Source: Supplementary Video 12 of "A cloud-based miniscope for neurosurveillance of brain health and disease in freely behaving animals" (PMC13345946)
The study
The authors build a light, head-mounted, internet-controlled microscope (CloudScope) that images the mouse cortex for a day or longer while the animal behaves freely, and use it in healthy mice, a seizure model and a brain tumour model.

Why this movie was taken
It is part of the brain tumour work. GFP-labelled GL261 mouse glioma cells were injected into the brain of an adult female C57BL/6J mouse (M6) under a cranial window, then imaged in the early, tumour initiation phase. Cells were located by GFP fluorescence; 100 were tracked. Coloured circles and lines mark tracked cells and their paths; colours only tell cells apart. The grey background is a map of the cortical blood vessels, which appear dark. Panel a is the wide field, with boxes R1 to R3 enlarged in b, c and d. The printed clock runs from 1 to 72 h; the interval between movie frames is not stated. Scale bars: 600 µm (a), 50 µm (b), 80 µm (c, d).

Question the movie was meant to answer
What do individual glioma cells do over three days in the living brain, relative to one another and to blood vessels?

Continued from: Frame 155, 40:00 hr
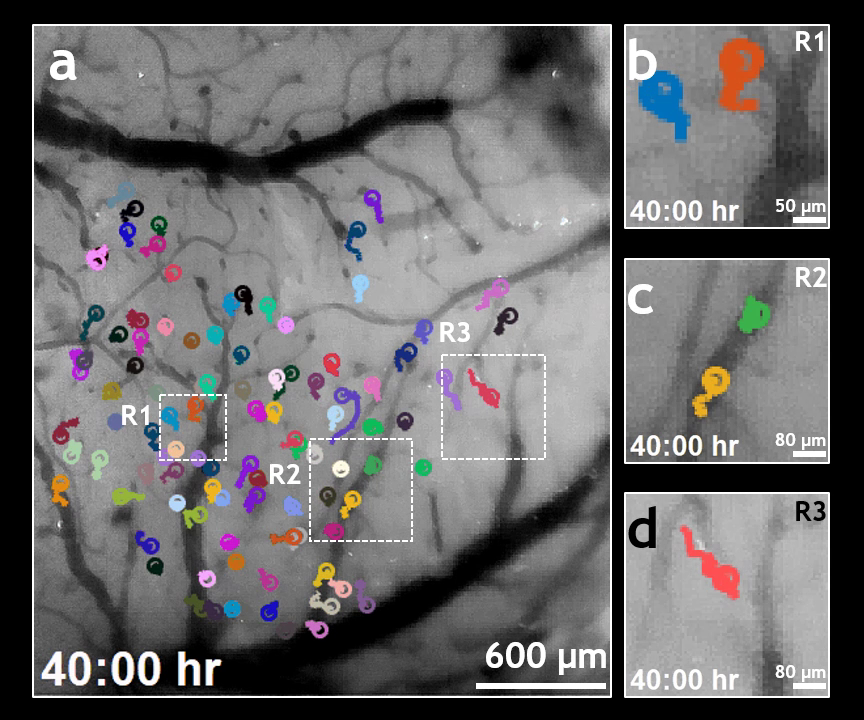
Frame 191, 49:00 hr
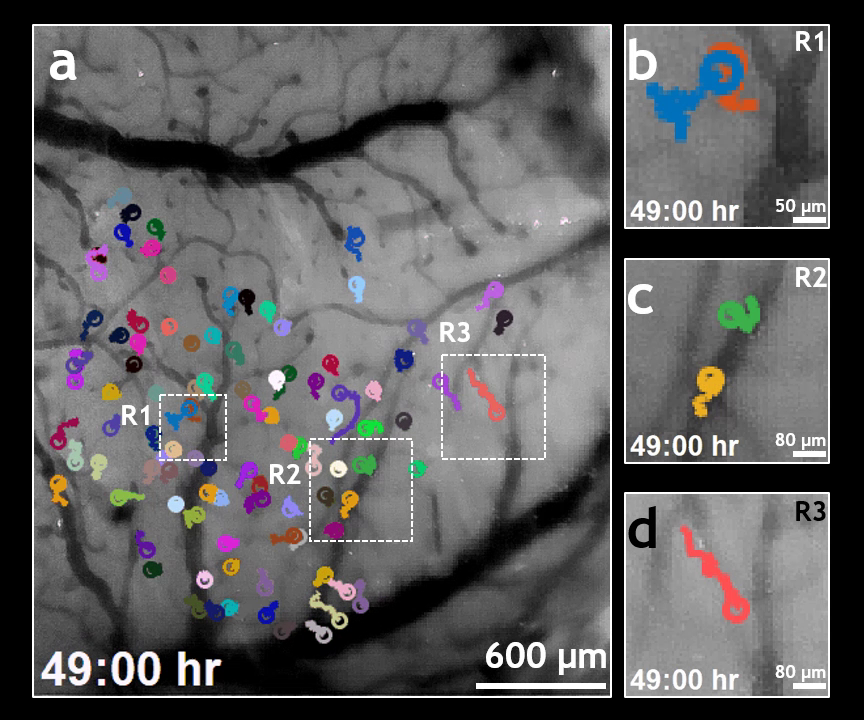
The R1 glioma cells finally come together after two days. Their separation falls from about 130 µm at 41 h to 100 at 43 h and 65 at 47 h, and by 49 h their markers overlap, leaving no more than about 15–20 µm. The cell farther from the vessel does nearly all the travelling, about 100 µm and against the slight shared shift. So I dismissed a sustained approach in this pair too firmly. It may be following a signal from its partner, but its path also leads toward the vessel. Contact cannot be confirmed without depth or cell shape.

Below R2, a cell moves about 80 µm to the edge of the lower large vessel, nearly as far as the R1 cell, so long moves toward vessels occur without a marked partner. In other work, GL261 cells spread preferentially along vessels (PMC7012982), which this would fit.

In R3, the cell edges forward by 41 h, pauses until about 46 h, then advances about 45 µm toward a vessel it has not reached, ending some 25 µm beyond its earlier farthest point. This strengthens the case for a persistent heading despite reversals.

In R2, the upper cell slips sideways toward tissue beside the vessel, mainly between 44 and 46 h, which argues against stable vessel tracking. One track in the upper field ends between 48 and 49 h, with no cause visible.

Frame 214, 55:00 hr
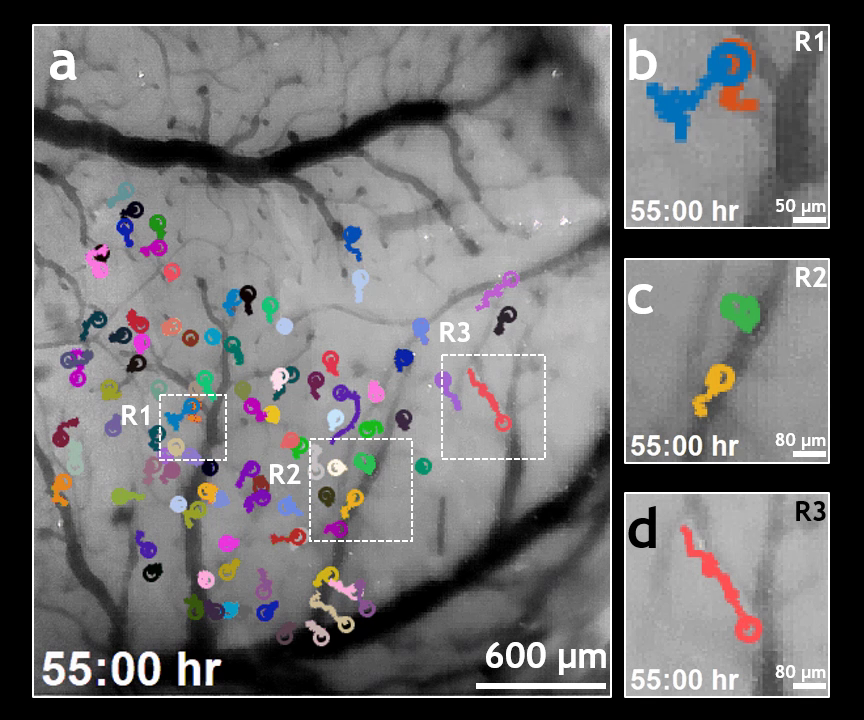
Two glioma cells on the right flank migrate toward or alongside vessels while most of the population stays settled. In R3, the cell advances about 55–60 µm, gradually once a brief shared back-and-forth at 54 h is set aside. Its neighbour shifts little and in another direction, so this is real migration. The marker now adjoins the vessel the cell had been approaching, which supports a vessel-directed path, although unresolved depth leaves contact unproven.

Above R3, the cell that had reached a large vessel by 26 h moves about 85–90 µm roughly along it, fastest before 51 h, and ends overlying it. This is the clearest sign of vessel tracking so far; perivascular matrix probably provides grip, though its path is partly oblique.

The R1 markers remain overlapped, so that pair's approach has lasted six hours. This fits adhesion or a shared niche, but two cells at different depths could look the same. The R2 pair keeps its spacing near 165–175 µm; the upper cell's sideways excursion at 54 h is mostly the shared shift, since its partner moves with it. On the left flank, one track ends between 54 and 55 h without a visible run.

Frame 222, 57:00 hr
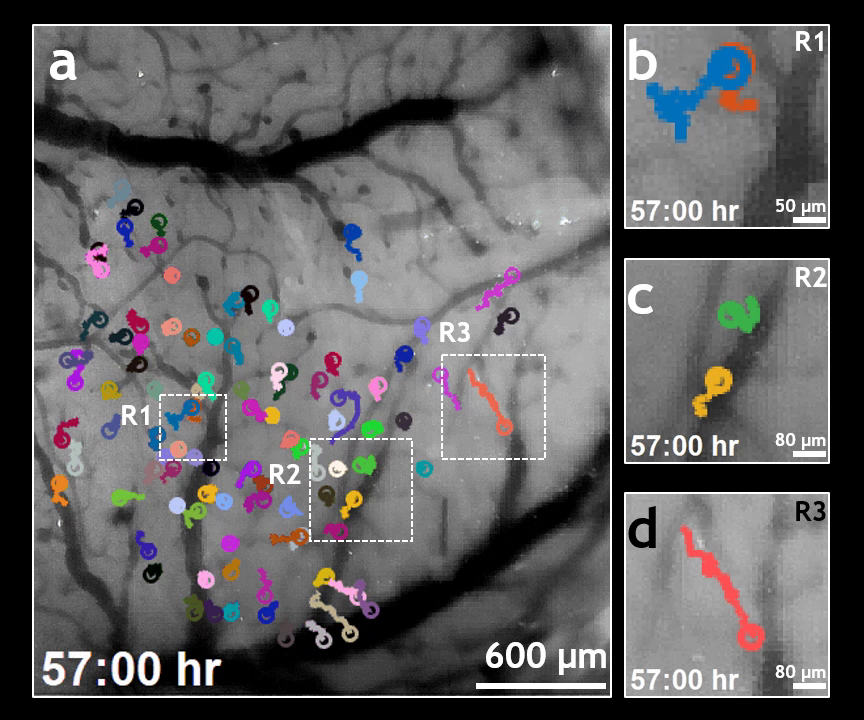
Most of the glioma population holds position, but a cell at the lower large vessel continues its advance. It moves roughly 40–50 µm in two steps, early and then after 56 h, carrying its marker from the vessel's edge to overlie the vessel, while its closest neighbours shift only 10–15 µm. This is probably real migration, and its long path leads obliquely onto the vessel. Other cells beside it have also edged that way over the previous days, so a local cue from the vessel is possible. The vessel wall may offer a favourable adhesive niche, but contact is unproven because the cell could lie above or below it.

The R3 cell adds only about 20 µm, slightly more than the small shared shift, while its neighbour moves the other way by about 25 µm. It keeps its heading beside the vessel it approached, but has slowed after its last burst and does not yet turn along the vessel.

In R2, the upper cell edges sideways again toward tissue beside the vessel, by no more than about 20 µm, so its perivascular position still looks loose. The R1 markers remain overlapped, extending that association to eight hours.

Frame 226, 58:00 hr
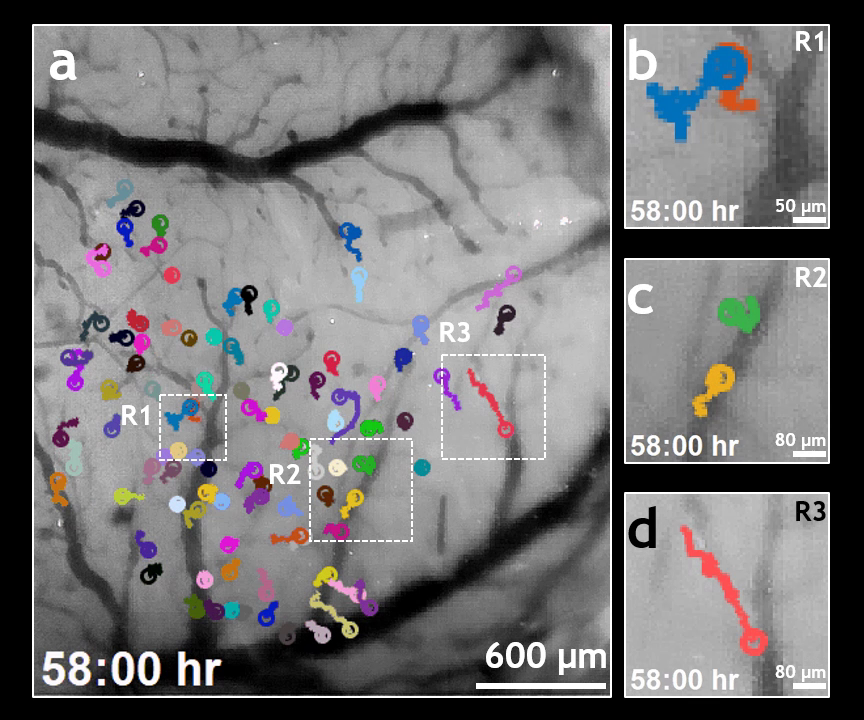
The glioma population is essentially at rest this hour. Most tracked cells shift no more than about 15 µm, in mixed directions, which is within the jitter seen earlier. The R3 cell adds only about 13–15 µm along its heading and still does not turn along the adjoining vessel. It is probably pausing after its advance to the vessel, perhaps as adhesions are rebuilt, though this one step could also be jitter.

The cell at the lower large vessel also stops advancing and still overlies the vessel, so its move was another short burst. The R2 cells keep their spacing, and the R1 markers remain overlapped for a ninth hour, consistent with a lasting association but not proof of contact.

Just beside R1, one cell's marker is no longer drawn. The cell may have died, left the focal plane or lost its GFP signal, or the track may simply have been dropped; this view cannot separate these. The tissue brightens across the whole field, so the paler vessels are not evidence of altered blood flow.

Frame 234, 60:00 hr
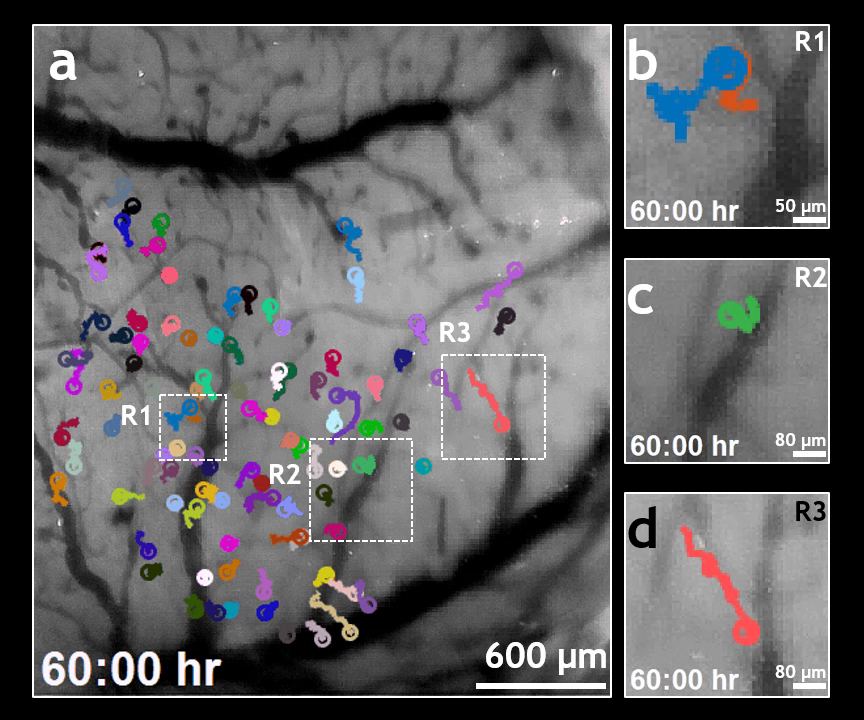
The R2 pair can no longer be followed: the lower glioma cell's marker and path disappear between 58 and 59 h and are still absent at 60 h, while its partner holds position at the vessel's edge. The lower cell made no obvious run beforehand, so lateral migration out of R2 is unlikely. It may have died or been cleared by immune cells, moved in depth, lost detectable GFP, or simply dropped out of tracking. The vessel beneath stays continuous, with no visible sign of local damage. The cell lost beside R1 has not reappeared either, so that loss is more than a one-hour lapse, though its cause stays unknown.

Above R3, the cell that had moved along the large vessel now lies on the vessel's far side, so in projection it has crossed the vessel rather than continued along it. In R3, the cell backs up about 25 µm after 59 h, more than the small shared shift, so part is probably real reversal. Arrival beside a vessel has not anchored it. The R1 markers stay overlapped, and most other cells rest.

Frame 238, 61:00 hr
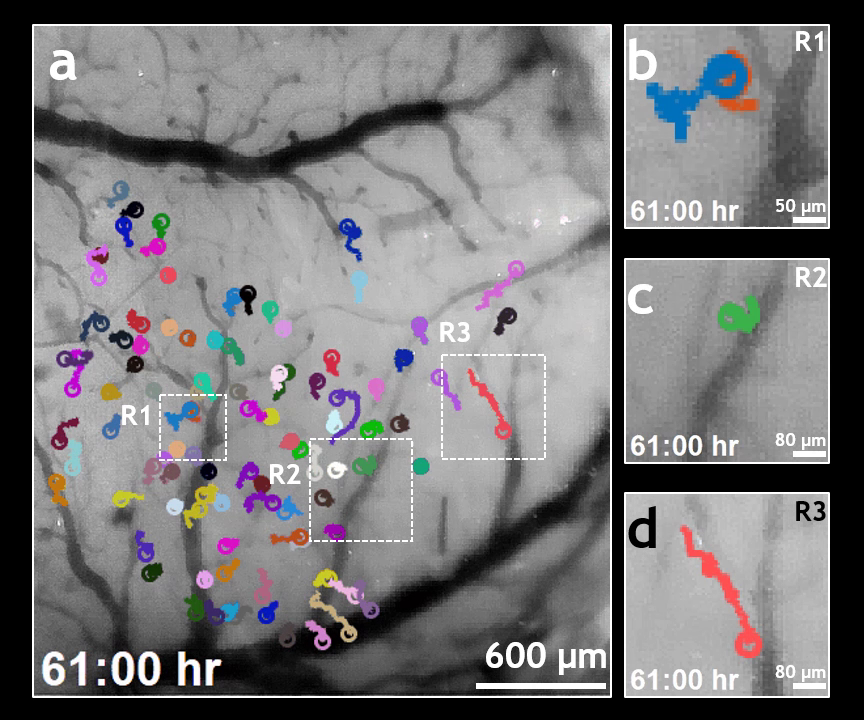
The R3 glioma cell steps forward again while almost all of the population rests. It moves about 30 µm along its earlier heading, regaining most of the ground it lost in the previous hour, while nearby cells shift no more than about 10 µm. Part of this advance is therefore probably real. The cell stays beside the vessel without turning along it, so it seems to be moving back and forth there rather than anchored or tracking. Unstable protrusions or weak adhesion could cause this, but cell shape is hidden, and such a quick reversal could also include tracking error.

Many other cells shift about 10–15 µm in a similar direction, too little to call migration. The R1 markers remain overlapped after 12 hours, favouring a lasting association over a brief crossing, though not proving contact. The lower R2 cell is still untracked and its partner holds still. The whole field brightens, so paler vessels do not indicate altered blood flow.

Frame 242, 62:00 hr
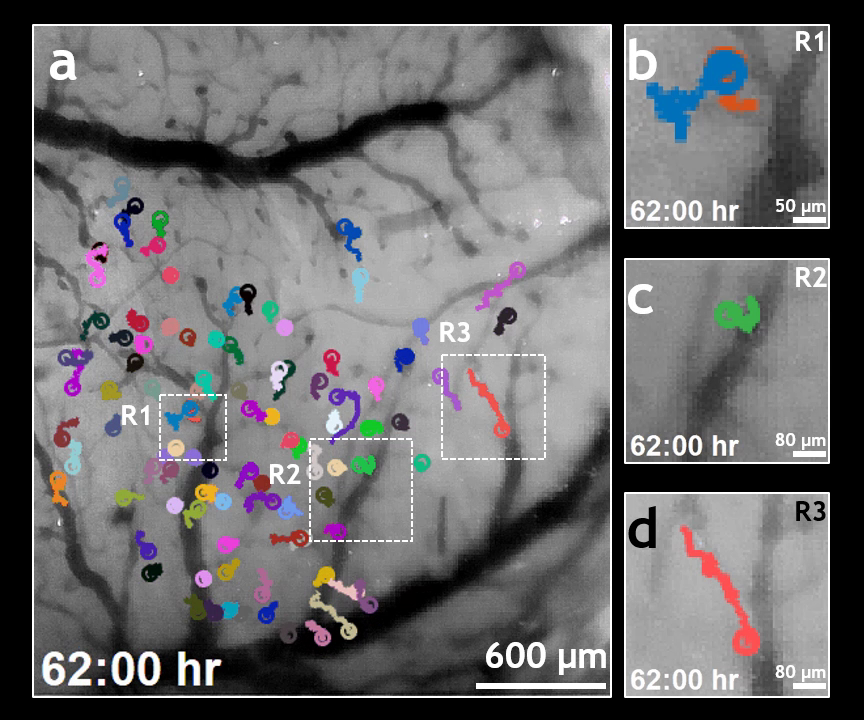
The glioma population is almost completely at rest this hour. Nearly all tracked cells shift by no more than about 15 µm, within the jitter seen before, so no new migration can be claimed. The R3 cell moves only about 10 µm back from its most advanced point and stays beside the vessel, without turning along it. Its back-and-forth steps of the last two hours have quietened, probably a pause between bursts, though weak adhesion or tracking error remain possible.

The remaining R2 cell edges roughly 10–15 µm toward tissue beside the vessel, too little to separate from jitter. Its former partner is still untracked, which makes a one-hour tracking lapse less likely but does not identify a cause. The R1 markers stay overlapped for a thirteenth hour, still favouring a lasting association. Fine vessels stand out more as the whole field darkens, which is not evidence of dilation or new vessel growth.

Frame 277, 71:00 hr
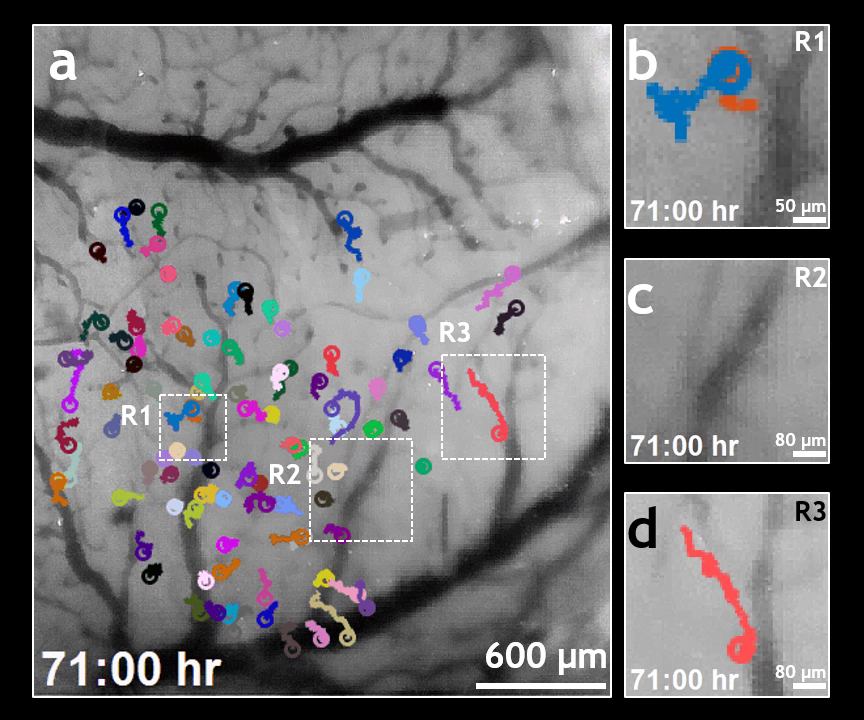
Most glioma cells still rest, but several resume slow migration over these nine hours. On the left flank, one cell moves about 75–80 µm, over half of it by 66 h and the rest after 69 h. Two other cells on that flank drift about 35–45 µm with the same downward tendency, while others beside them stay still. The fast traveller above R2 turns again, by roughly 60 µm; a cell above R3 creeps about 40–50 µm toward a large vessel, and one at the lower large vessel moves about 60 µm farther over it. Headings differ across the field, which favours individual polarisation, but the similar local headings leave room for regional cues.

The R3 cell makes a short hook beside its vessel, netting only about 20 µm, so it has neither settled firmly nor begun tracking along it. R1's markers stay overlapped after 22 hours despite slight wobble, strengthening the case for a lasting association.

The remaining R2 track disappears between 64 and 65 h, and two tracks toward the upper left end between 65 and 66 h. Immune clearance, death, depth change, weak GFP or tracking loss remain possible.

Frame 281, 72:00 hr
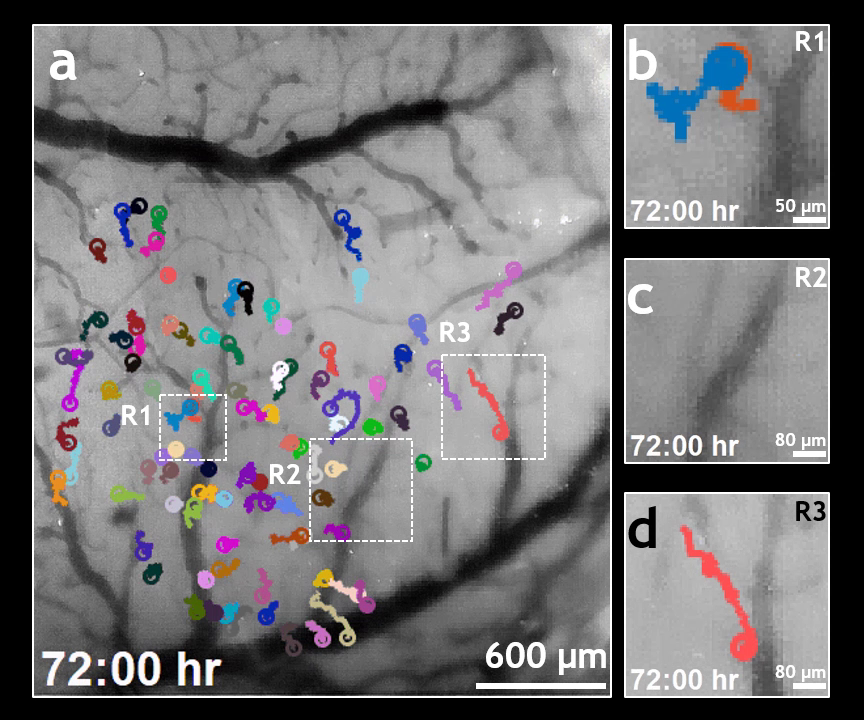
The glioma population ends the recording mostly at rest. Nearly all tracked cells shift by no more than about 15 µm this hour, many in a similar direction, so no new migration can be claimed. The R3 cell edges only about 10 µm toward its vessel, and the R1 markers remain overlapped after 23 hours. That persistence favours a lasting association, but adhesion, a shared niche and overlap at different depths remain possible. R2 still has no tracked pair.

Over three days, most cells end within 100 µm of where they were first tracked, a typical net shift being about 70 µm, while a minority migrated farther in separate bursts. Vessels in the upper field have themselves shifted by up to about 70 µm, in the same direction as the cells among them, so much of those cells' drift is probably tissue or alignment movement. The R3 cell ends roughly 310–330 µm from its start, despite pauses and reversals; the fast traveller above R2 followed a looping path through tissue. By contrast, several cells near the lower large vessel moved toward or over it although that vessel did not move away from them, so a shared local cue is possible there. Elsewhere individual polarity and local adhesion probably matter more. One cell moved along a vessel and then crossed it, so vessel proximity did not reliably anchor cells. Lost tracks leave some fates unknown.

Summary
GL261 glioma cells seeded in living mouse cortex mostly ended within about 100 µm of where they were first tracked over 72 h (typically about 70 µm), while a minority migrated farther in separate bursts with pauses and reversals. This fits the known glioma cycle of leading protrusion, adhesion and rear contraction, although the markers hide cell shape. Vessels in the upper field also shifted by up to about 70 µm, so much of the drift of cells there is probably not migration.

The R3 cell moved by 7 h, retreated at 12, 17 and 35 h, and advanced strongly at 26–30 h and 46–55 h. It reached a vessel's side by 55 h and ended about 320 µm from its start. Above R2, another cell travelled about 130 µm between 17 and 26 h, mostly by 21 h, then paused and later turned, leaving a looping path. Near the lower large vessel, several cells moved toward or over it, one by about 250 µm.

The R1 cells began about 125 µm apart, converged between 41 and 49 h, and stayed overlapped to 72 h. The R2 cells moved back and forth on a vessel, closest at 20 and 31 h (about 140–150 µm); their tracks ended at 58–59 h and 64–65 h. Differing timing and headings suggest individual polarity over most of the field, but the common heading at the lower vessel leaves room for a local cue.

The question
The movie answers this partly. It clearly shows that individual cells differ: compare the short paths of most cells with the long R3 path at 31, 58 and 72 h. Relative to one another, the R1 cells converge (1, 31 and 58 h), whereas the R2 cells approach and separate (14, 20 and 31 h, then 40 h) before tracking ends.

Relative to vessels, the R3 cell comes alongside one by 55 h. A cell above R3 moves roughly along a large vessel between 49 and 55 h but lies on its far side by 60 h. Cells near the lower large vessel move toward or over it (31, 49, 57 and 72 h). Others travel through tissue without following visible vessels. A mixture is expected: GL261 cells spread preferentially along vessels in earlier intravital work (PMC7012982), while in human glioblastoma grafts fewer than 40% of cortical cells migrated perivascularly (PMC11387418). Cell contact, perivascular attachment and attraction remain unproven because depth, cell shape and most capillaries are unresolved.

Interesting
1. The R3 cell kept a net heading despite reversals, and several cells near the lower large vessel shared a heading toward it. They may follow a stable cue, such as a vessel-derived gradient, a polarity memory or a hidden fibre tract. The headings are well supported; their cause is a guess. SDF-1/CXCR4 signalling has been linked to vessel co-option in GL261 tumours (PMC7012982), so two-photon imaging of cell shape and capillaries with local CXCR4 blockade could test it.

2. The R1 pair stayed overlapped for 23 h after a late, largely one-sided approach. This could reflect adhesion, attraction or a shared niche. Convergence in projection is clear; interaction is uncertain, as only one pair is featured. Depth-resolved imaging, adhesion-molecule knockout and comparison with simulated independent paths would test it.

3. At least eight tracks ended without visible escape, scattered from 22 to 66 h and including both R2 cells. Immune clearance is possible because the cells carry GFP in an immunocompetent host, but death, depth change, GFP loss and tracking failure are equally compatible. Confidence in a biological cause is low. Imaging labelled microglia and T cells with a death reporter, and repeating in immunodeficient mice, would help.

